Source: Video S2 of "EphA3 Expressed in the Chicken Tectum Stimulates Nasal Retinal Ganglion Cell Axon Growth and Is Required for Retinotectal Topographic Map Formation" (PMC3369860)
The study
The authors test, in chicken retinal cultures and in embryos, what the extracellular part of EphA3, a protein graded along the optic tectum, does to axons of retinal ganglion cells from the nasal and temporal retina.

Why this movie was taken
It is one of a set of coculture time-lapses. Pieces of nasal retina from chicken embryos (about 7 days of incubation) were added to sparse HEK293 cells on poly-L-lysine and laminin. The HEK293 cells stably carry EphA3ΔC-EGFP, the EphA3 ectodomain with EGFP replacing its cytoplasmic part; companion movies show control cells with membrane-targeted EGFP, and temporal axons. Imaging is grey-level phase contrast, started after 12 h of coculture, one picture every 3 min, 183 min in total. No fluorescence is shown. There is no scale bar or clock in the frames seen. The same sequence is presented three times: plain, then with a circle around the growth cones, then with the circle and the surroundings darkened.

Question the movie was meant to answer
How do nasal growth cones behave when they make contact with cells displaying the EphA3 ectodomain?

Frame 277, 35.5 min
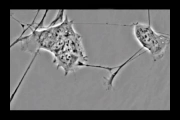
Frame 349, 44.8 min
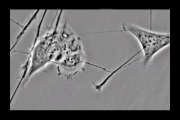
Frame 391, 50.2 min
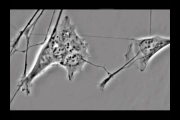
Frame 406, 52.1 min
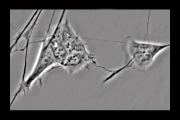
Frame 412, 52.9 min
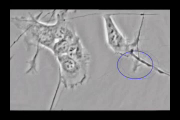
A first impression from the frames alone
Partial collapse is followed by tethered recoil and re-entry in one contact. Seen: a broad lamella touches the margin, condenses to a dense wedge, is briefly separated from the cell except for a thin process, then moves inside the margin on a straight shaft. Known: ephrin-A reverse signalling and Eph-ephrin binding can give either repulsion or adhesion. Inference: the two may act in sequence here, with peripheral actin lost while a small tether holds and allows re-advance. That is more specific than collapse or continued growth alone. Similar narrowing occurs on laminin, so the cause is not established.

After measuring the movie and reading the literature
Growth cone shrinks at contact, then enters
In one filmed contact, a nerve-fibre tip touching a cell that carries EphA3 briefly shrank to a dark knob just off the cell and then moved past its edge; whether a thread held it throughout could not be verified, and the cause is untested.

The claim fails on one part and is untested on another. That a tether held the growth cone through its recoil could not be verified: the line from wedge to cell edge stands above shifted positions at frame 247, is marginal at 250 and is lost at 253, and spikes at the same place before contact give equal contrast. That EphA3 and ephrin-A act first as repulsion and then as adhesion cannot be tested with one unlabelled event.

What is seen, once, is this. A nasal retinal growth cone lays a broad lamella against HEK cells displaying the EphA3 ectodomain (frames 238-244). It becomes a compact dark wedge by 250, its front 5-6 pixels (roughly 2.5 um) off the edge. The front moves from x=89 at 253 to 83 at 262, and a dark triangle continuous with the shaft lies inside the edge by 271. The compaction is unlike earlier narrowing of the same growth cone: 12-14 compact dark pixels in four frames against 0-4 in 13 earlier ones. That counts against my own simplest rival, narrowing on laminin. Part of the spread area was, however, already lost before condensation. The two replays are copies, and absolute duration is uncertain.

It occurs in 1 of 2 EphA3 contacts followed in this movie; the first, already under way at the start, shows no such recoil. It is in 0 of 2 other movies. In the control movie a growth cone touches an EGFP-F cell, withdraws, re-touches and withdraws, so recoil and re-contact alone do not require EphA3. Entry over the cell was not seen there, but the authors already report more positive contacts on EphA3 cells.

I favour ordinary contact retraction followed by advance, about 50%. EphA3-driven collapse with recovery is the main rival: soluble EphA3 collapses chick retinal growth cones and they recover within two hours, at high dose. At low dose the source paper finds longer nasal axons instead. HEK movement over the growth cone remains possible.

Fig. 4D prints this contact but skips the wedge; Figs 3, 5 and S1 do not show it. What is left as new is narrow: one contact that the paper shows as growth passed through a brief condensed state that a snapshot might score as collapse. Scoring full time courses on EphA3 and control cells would show whether that matters.

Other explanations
1. EphA3 triggers partial collapse through axonal ephrin-A, then adhesion or desensitisation allows re-advance (first reader): about 22%. For: compaction is linked to contact; EphA3-Fc collapses chick retinal growth cones (64.4% at 20 min) with recovery (22.6% at 120 min) in PMC5517148. Against: that needed 15 ug/ml; the source finds growth stimulation of nasal axons at 1-4 nM EphA3-Fc, peak 2 nM, and mainly positive contacts; 1 event only; the earlier EphA3 contact in the same movie shows no such recoil; the holding tether is unverified at 253.
2. Any cell contact triggers a brief contact retraction, independent of EphA3: included in the best explanation and not separable from rival 1 without more control contacts.
3. HEK cell pulls or ruffles over the growth cone, making apparent re-entry: about 18%. For: HEK spikes give the same ridge contrast as the supposed tether; by 310-328 the shaft ends at an edge near x=85. Against: the wedge moves while the edge changes less at 250-262.
4. The inside triangle is a HEK structure: about 7%. Against: continuous with the shaft at 262-274 and in replay 2.
5. Splice or focus artefact: under 3%; no jump in 244-283.

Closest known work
Nearest: PMC5517148 (opened passages): chick retinal growth cones, nasal and temporal combined, collapse to soluble EphA3-Fc and recover within 120 min. Same ligand ectodomain, axon type and order; differs in soluble high-dose cue and population counts. Left as new: only that one contact with a cell-displayed ectodomain shows condensation then entry; cause untested. PMC3705140 (opened passages): NG108-15 collapse modes with retraction fibres or held position and possible resumed growth; same morphology, no Eph ligand. PMC5855093 (opened passages): Xenopus retinal growth cones cross, fasciculate, track by alternating filopodial contact and withdrawal, stall or retract on axons; different partner. PMC3369860 (source, opened): same contact shown, scored as growth. PMC5550979: search listing only, not opened.

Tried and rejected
Tests the claim needs. (a) Tether present through separation: run, came out weak or negative (above shifted positions at 247, marginal at 250, absent at 253; pre-contact values overlap). (b) Condensation unlike earlier narrowing: run, supports the observation and counts against my laminin rival. (c) Repeat in another EphA3 contact: run, not seen at the first S2 contact or in S3. (d) Rates in EphA3 against EGFP-F, ephrin-A removal, actin and microtubule labels: cannot be run from these movies.
Rejected measures: replays as repeats (copies); whole-box dark-pixel count, which includes shaft and gave 10-16 on laminin against 18 at contact; HEK edge from halo peak, which jumped x=76-87; S1 minimum intensity, which could not separate tip from shaft; supplied clock as real time. The paper's text and Fig. 4 were fetched alongside early pixel work rather than strictly after it.

